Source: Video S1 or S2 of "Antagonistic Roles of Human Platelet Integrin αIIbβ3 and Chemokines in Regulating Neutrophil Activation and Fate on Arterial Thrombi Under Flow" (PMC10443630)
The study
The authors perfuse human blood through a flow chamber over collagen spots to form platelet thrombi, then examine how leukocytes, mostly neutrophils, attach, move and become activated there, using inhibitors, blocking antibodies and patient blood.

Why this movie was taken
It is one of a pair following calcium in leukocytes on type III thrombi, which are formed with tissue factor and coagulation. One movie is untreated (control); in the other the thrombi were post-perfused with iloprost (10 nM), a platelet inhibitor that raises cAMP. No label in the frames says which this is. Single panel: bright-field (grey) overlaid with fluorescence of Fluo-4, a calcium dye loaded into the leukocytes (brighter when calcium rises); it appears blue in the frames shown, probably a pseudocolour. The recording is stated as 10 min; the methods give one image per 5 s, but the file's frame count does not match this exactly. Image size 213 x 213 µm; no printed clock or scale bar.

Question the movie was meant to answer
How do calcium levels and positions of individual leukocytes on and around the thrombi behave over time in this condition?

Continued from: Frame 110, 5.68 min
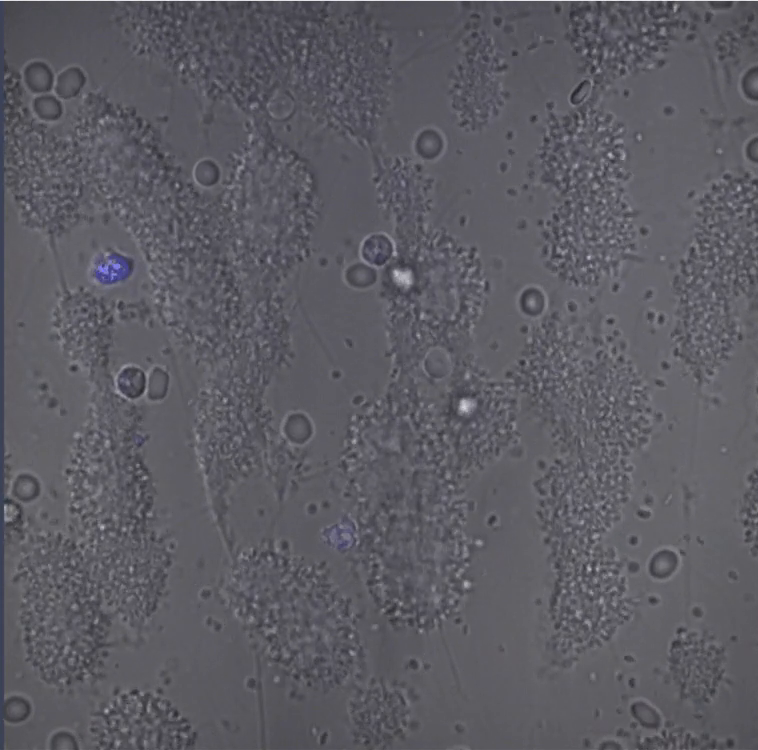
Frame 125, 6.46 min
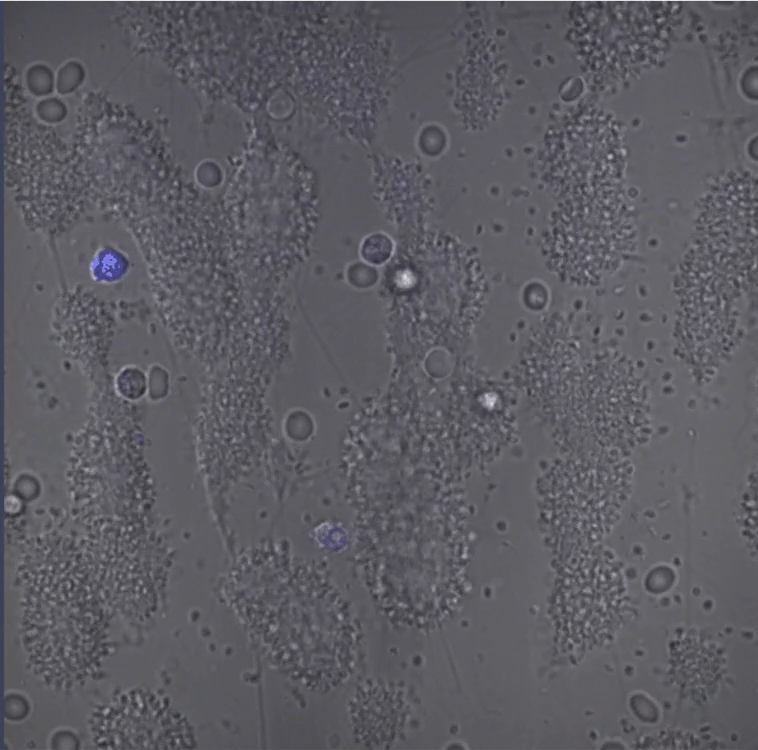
The leukocyte beside the lower thrombus combines its clearest crawl with a transient rise in calcium. As it spreads and moves 2–3 µm away from the aggregate, largely giving up its edge contact, its Fluo-4 climbs by about a third: the clearly labelled area doubles by 5.94–6.04 min, stays raised to 6.35 min, then starts to fall. The signal surrounds a pale, round compartment. Spreading should thin and dim the cell, so calcium probably rises, although a flatter body also lies more fully in focus. The level stays far below that of the high-calcium cell, so strong elevation and lasting platelet contact seem unnecessary for movement.

The lower refractile body also makes its clearest crawling run. It inches forward at first, then moves about 5 µm between 6.04 and 6.46 min, roughly 11 µm/min. Its path runs over the platelets, across the apparent flow axis, toward the thrombus margin, while red cells hardly move across the flow, which argues against drag. It still shows no clear Fluo-4 signal, though it may lie above focus or be poorly loaded.

The high-calcium cell completes its outward step: its thrombus-facing edge retracts about 1 µm while the outer edge holds, probably through rear release, and the body rounds up. Its brightest Fluo-4 area dips near 5.94 min, then enlarges abruptly by 6.46 min, consistent with a small calcium rise or thickening. The quiet leukocytes remain round and low in calcium.

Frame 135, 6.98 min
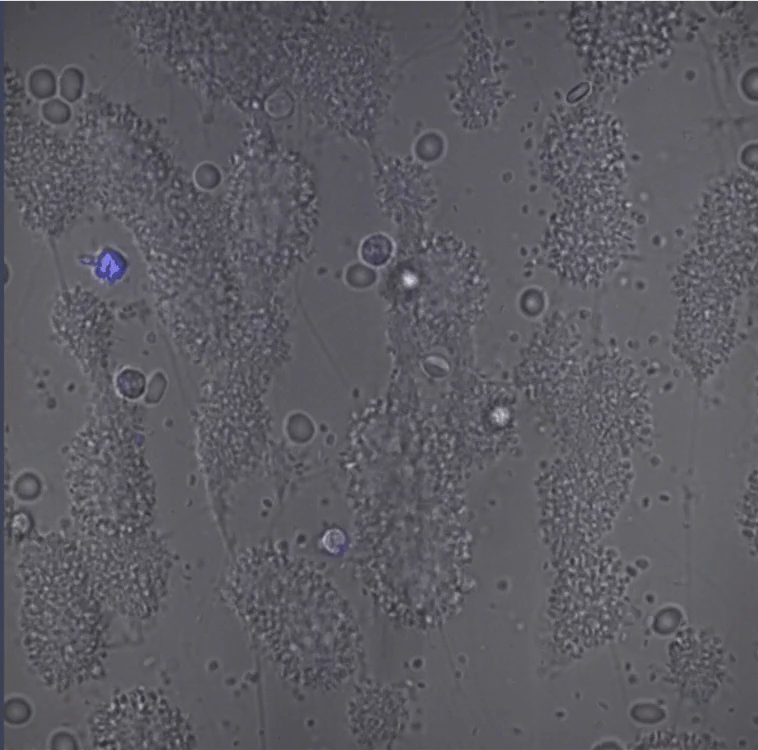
The high-calcium leukocyte pushes out a new slender protrusion away from the thrombus, mainly in the last few frames. Its tip reaches about 3–4 µm beyond the cell's former outer margin, so this is new extension, not just a retraction fibre, while the rest of that margin draws in 1–1.5 µm and the thrombus-facing edge holds. Fluo-4 along its outline suggests continuous cytoplasm; the looped, pale-centred tip could be a narrow pseudopod, a bleb or a stretched tether. Calcium stays high, with the brightest patches merging into one.

The leukocyte beside the lower thrombus reverses its departure: by 6.72 min it has contracted to a compact refractile body, then rounds up about 1–2 µm back toward the edge. Its weak Fluo-4 narrows to one side, suggesting lower calcium or a body lifted from focus.

The lower refractile body advances 5 µm in two steps, then pauses. It now heads partly the way nearby red cells drift, so drag may assist crawling. The two quiet leukocytes remain unresponsive.

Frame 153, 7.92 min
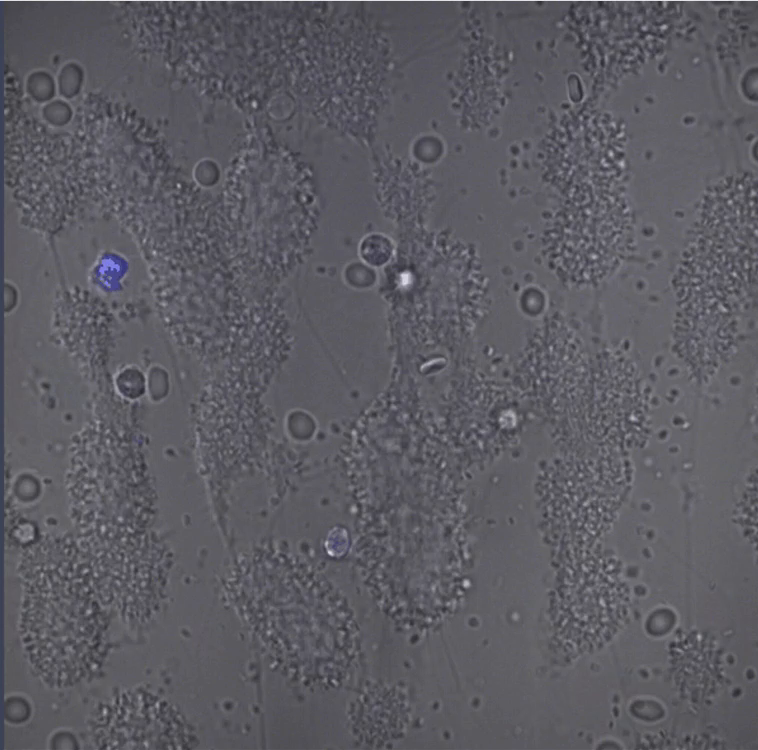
The high-calcium leukocyte abandons its slender protrusion, which shortens and is gone by about 7.45 min, so that tip gained no lasting foothold. Its withdrawal into the body favours a narrow pseudopod or tether being reeled in over one that tore off. By 7.92 min the cell has become bean-shaped and shifted about 1.5–2 µm parallel to the aggregate edge, again turning rather than persisting. Its brightest Fluo-4 area nearly doubles around 7.4–7.5 min, then returns to where it began, so calcium may have risen briefly.

The leukocyte beside the lower thrombus respreads between 7.29 and 7.45 min: it widens, loses its refractile rim and edges about 1 µm toward the platelets, then regains a rim by 7.92 min. Weak Fluo-4 again covers much of the cell, so part of its earlier narrowing was probably lifting out of focus. It recovers to only about two-thirds of its level near 6 min, though, so a real calcium decline probably contributed.

The lower refractile body mostly pauses, then advances about 2 µm near the thrombus margin. It becomes less bright and more granular, perhaps flattening, still without clear Fluo-4. Behind it on the central thrombus, a red cell that had lain flat now stands on edge, so it is held only loosely. The two quiet leukocytes remain round and low in calcium.

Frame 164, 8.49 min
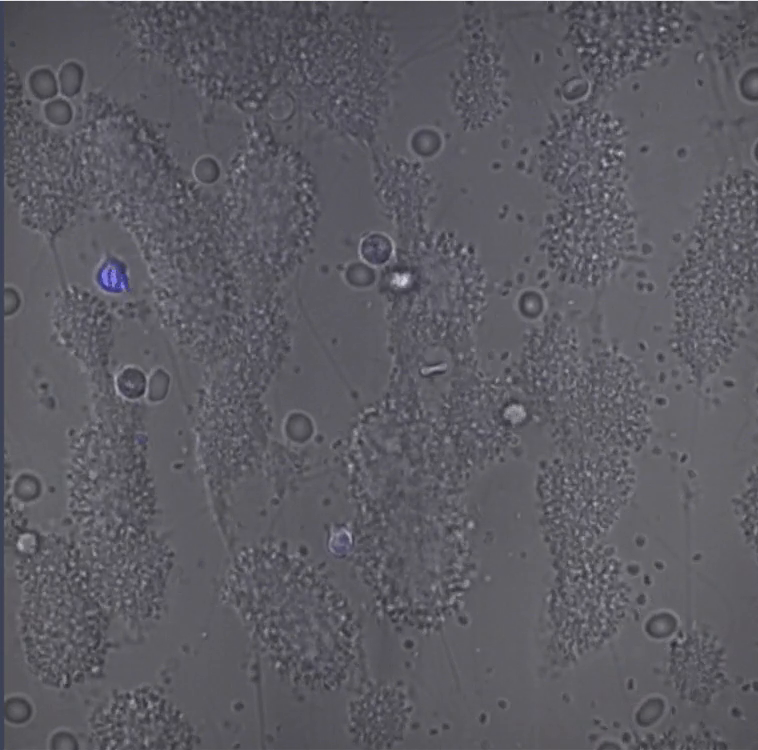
The high-calcium leukocyte finishes its latest turn mainly by drawing in its rear. Its bean-shaped notch fills in and its trailing end contracts by about 1.5–2 µm while the front gains less than 1 µm, so the cell centre shifts nearly 2 µm parallel to the aggregate edge. The opposite end narrows beneath a thin, pale point and is probably a contracting rear still held by retraction fibres. Fluo-4 stays high, and its brightest areas regroup into bands without a clear calcium decline; the bands need not reflect compartments.

The leukocyte beside the lower thrombus trades its smooth oval for an angular body with two short projections by about 8.23 min. It edges less than 1 µm toward the platelets with modest calcium, so it is probing rather than travelling.

The lower refractile body waits, then shifts about 2 µm upstream in the final step. Some red cells swing about 1 µm the same way, so a small flow fluctuation may contribute. The one at the field's edge moves a similar distance in another direction, and the upper one lengthens. Because these changes coincide, a recording gap may make the movement look abrupt. The two quiet leukocytes remain round and low in calcium.

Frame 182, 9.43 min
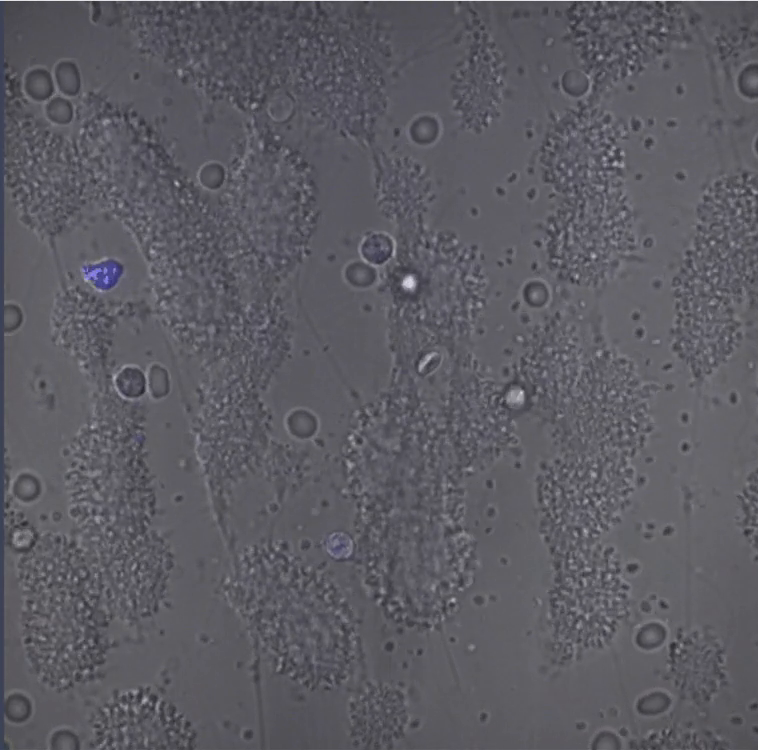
The high-calcium leukocyte abandons its last crawling direction and builds a new front on another side. It first rounds up, losing its pale-pointed end by about 8.65 min and staying nearly round until about 8.9 min. A small point then appears, and over about 25 s it extends away from the large elongated thrombus toward the fine strand nearby. Its leading edge ends 4–5 µm further out and its opposite edge follows by about 1.5–2 µm, which fits actin-driven protrusion with partial rear release. The brightest Fluo-4 patches gather in the new front, although their total area falls to less than half of that at 8.49 min. Calcium therefore probably eases overall while staying high; a local rise in the front is possible, but focus, dye distribution or clipping could also produce this.

The leukocyte beside the lower thrombus withdraws its projections and becomes a smooth circle by about 9.27 min, with modest calcium and little travel.

The lower refractile body shifts nearly 4 µm upstream in the last step, when several red cells swing 3–7 µm the same way. A brief flow reversal, not crawling, probably moved it. The rod-like body on the central thrombus tilts to show an oval disc; it is the red cell that lay flat there until about 7 min. The quiet leukocytes remain unchanged.

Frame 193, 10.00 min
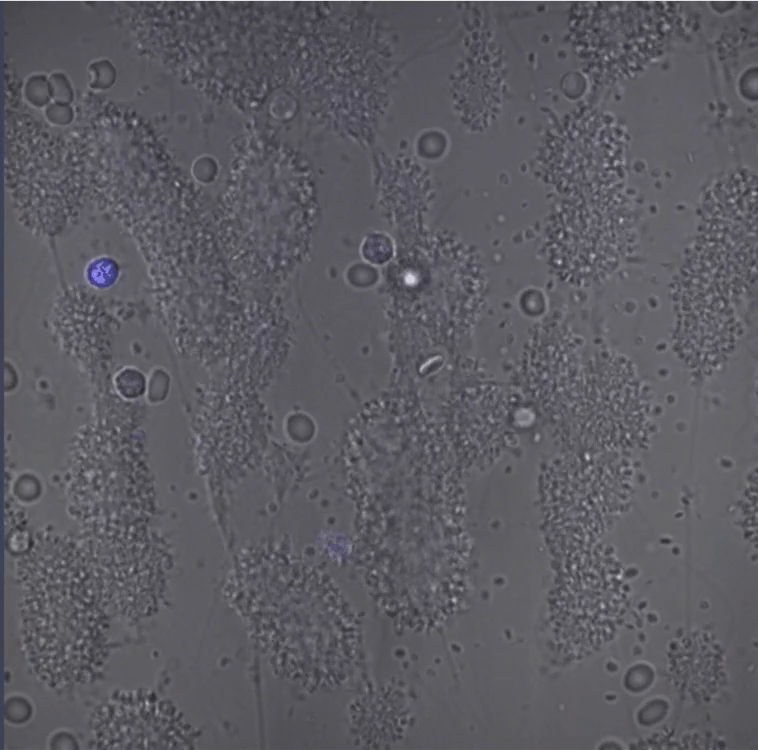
The high-calcium leukocyte gives up its newest front and rounds up again. Its leading tip withdraws about 1–1.5 µm while its opposite edge follows by about 1 µm, leaving a nearly circular cell, probably shaped by cortical tension on reduced adhesions. Its brightest Fluo-4 area enlarges, so a calcium rise is possible, though rounding also thickens the cell. The gathering of signal in the front did not persist.

The leukocyte beside the lower thrombus respreads mainly after 9.69 min, losing its refractile rim and becoming angular with modest calcium.

The lower refractile body jumps about 5–6 µm downstream at 9.58 min, undoing its last upstream shift, then nearly stops. Nearby red cells swing 2–7 µm the same way in that step, so returning flow probably carried it. Such rocking along the flow should be kept apart from its slower advance across the thrombus.

The quiet leukocytes remain round and low in calcium. Over ten minutes, the order of calcium among the cells has not changed: the high-calcium cell fluctuated and repeatedly repolarised yet never left its gap. That alone cannot identify iloprost or control.

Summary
Platelets captured on collagen build thrombi. From other work, their P-selectin, chemokines and integrin ligands can hold leukocytes, raise their calcium and start crawling; P-selectin alone can raise calcium in arrested neutrophils under flow (PMC5291781). Here the thrombi stay largely intact for 10 min, while the leukocytes differ cell by cell.

One leukocyte in a gap beside a thrombus keeps high Fluo-4 throughout, but with fluctuations: its brightest area shrinks during rounding to 1.04 min, nearly triples at 1.98 min, then falls several-fold by about 4 min. It takes a crawling step along the thrombus edge around 4.48 min, moves outward by 6.46 min, extends and withdraws a slender protrusion between 6.7 and 7.45 min, and is round again at 10.00 min. Its centre shifts back and forth over about 30 µm yet ends only about 6 µm from its start.

A weaker-calcium leukocyte beside the lower thrombus alternates spreading and rounding, with about 1 µm net displacement. Its Fluo-4 halves in the first 0.8 min, peaks at about 5.9–6.35 min while it spreads and crawls, and is lowest near 7.1–7.3 min when it is round. Two round leukocytes remain quiet. A refractile body without clear Fluo-4 ends about 25 µm away, almost all of it across the flow. Those cross-flow steps are not shared by red cells, so it probably crawls; its rocking along the flow is largely shared with them.

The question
The movie answers this partly. The ranking of the leukocytes is stable: one high, one modest and two low from 0.00 to 10.00 min, without spread to neighbours. Within that ranking, calcium probably varies: compare 1.67, 1.98 and 3.96 min for the high-calcium cell, and 5.68, 6.04 and 7.14 min for the modest one. The haze over the platelets stays nearly constant, so general bleaching or a display change does not explain this. Positions are mostly confined: compare 0.00, 4.48 and 10.00 min for the high-calcium cell's small displacement and the quiet cells' fixed places. In other flow chambers, granulocytes crawl around thrombi at about 5–7 µm/min (PMC8819951) and slow after blood is washed out (PMC11552338), so these cells are slow.

The paired recording, a field of the same size, shows about 12–15 Fluo-4-positive leukocytes, several travelling and at least one flaring and recovering repeatedly. This movie is therefore the quieter of the two, which would fit iloprost, but neither recording is labelled, and donor, field and display may differ. Absolute calcium remains unresolved, because the display may clip, and cell thickness and focus alter Fluo-4 brightness.

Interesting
1. The high-calcium leukocyte changes front repeatedly without sustained travel. Neutrophils on P-selectin alone gave a single calcium peak that fell back within minutes (PMC5291781), so ten minutes of elevation suggests further stimulation. Lasting calcium elevation might prevent one stable front, or adhesions may release poorly. The behaviour is clear; the cause is a guess from one cell. Calcium chelation with BAPTA, Mac-1 blockade and an actin reporter in neutrophil-like cells could separate these.

2. The modest-calcium leukocyte tends to be brighter when flattened and dimmer when rounded and refractile. Calcium may rise with spreading, or a flat cell may simply lie better in focus. I am fairly confident of the pattern and unsure of the cause. Faster ratiometric calcium imaging with interference reflection microscopy would relate calcium to contact area.

3. The longest-travelling body lacks clear Fluo-4 signal. It could be a low-calcium crawling neutrophil, or a poorly loaded or out-of-focus cell. I am moderately confident that it moves actively across the flow. CD66b and CD14 labelling, confocal stacks, ionomycin at the end to check loading, and tracking with flow stopped would test this.

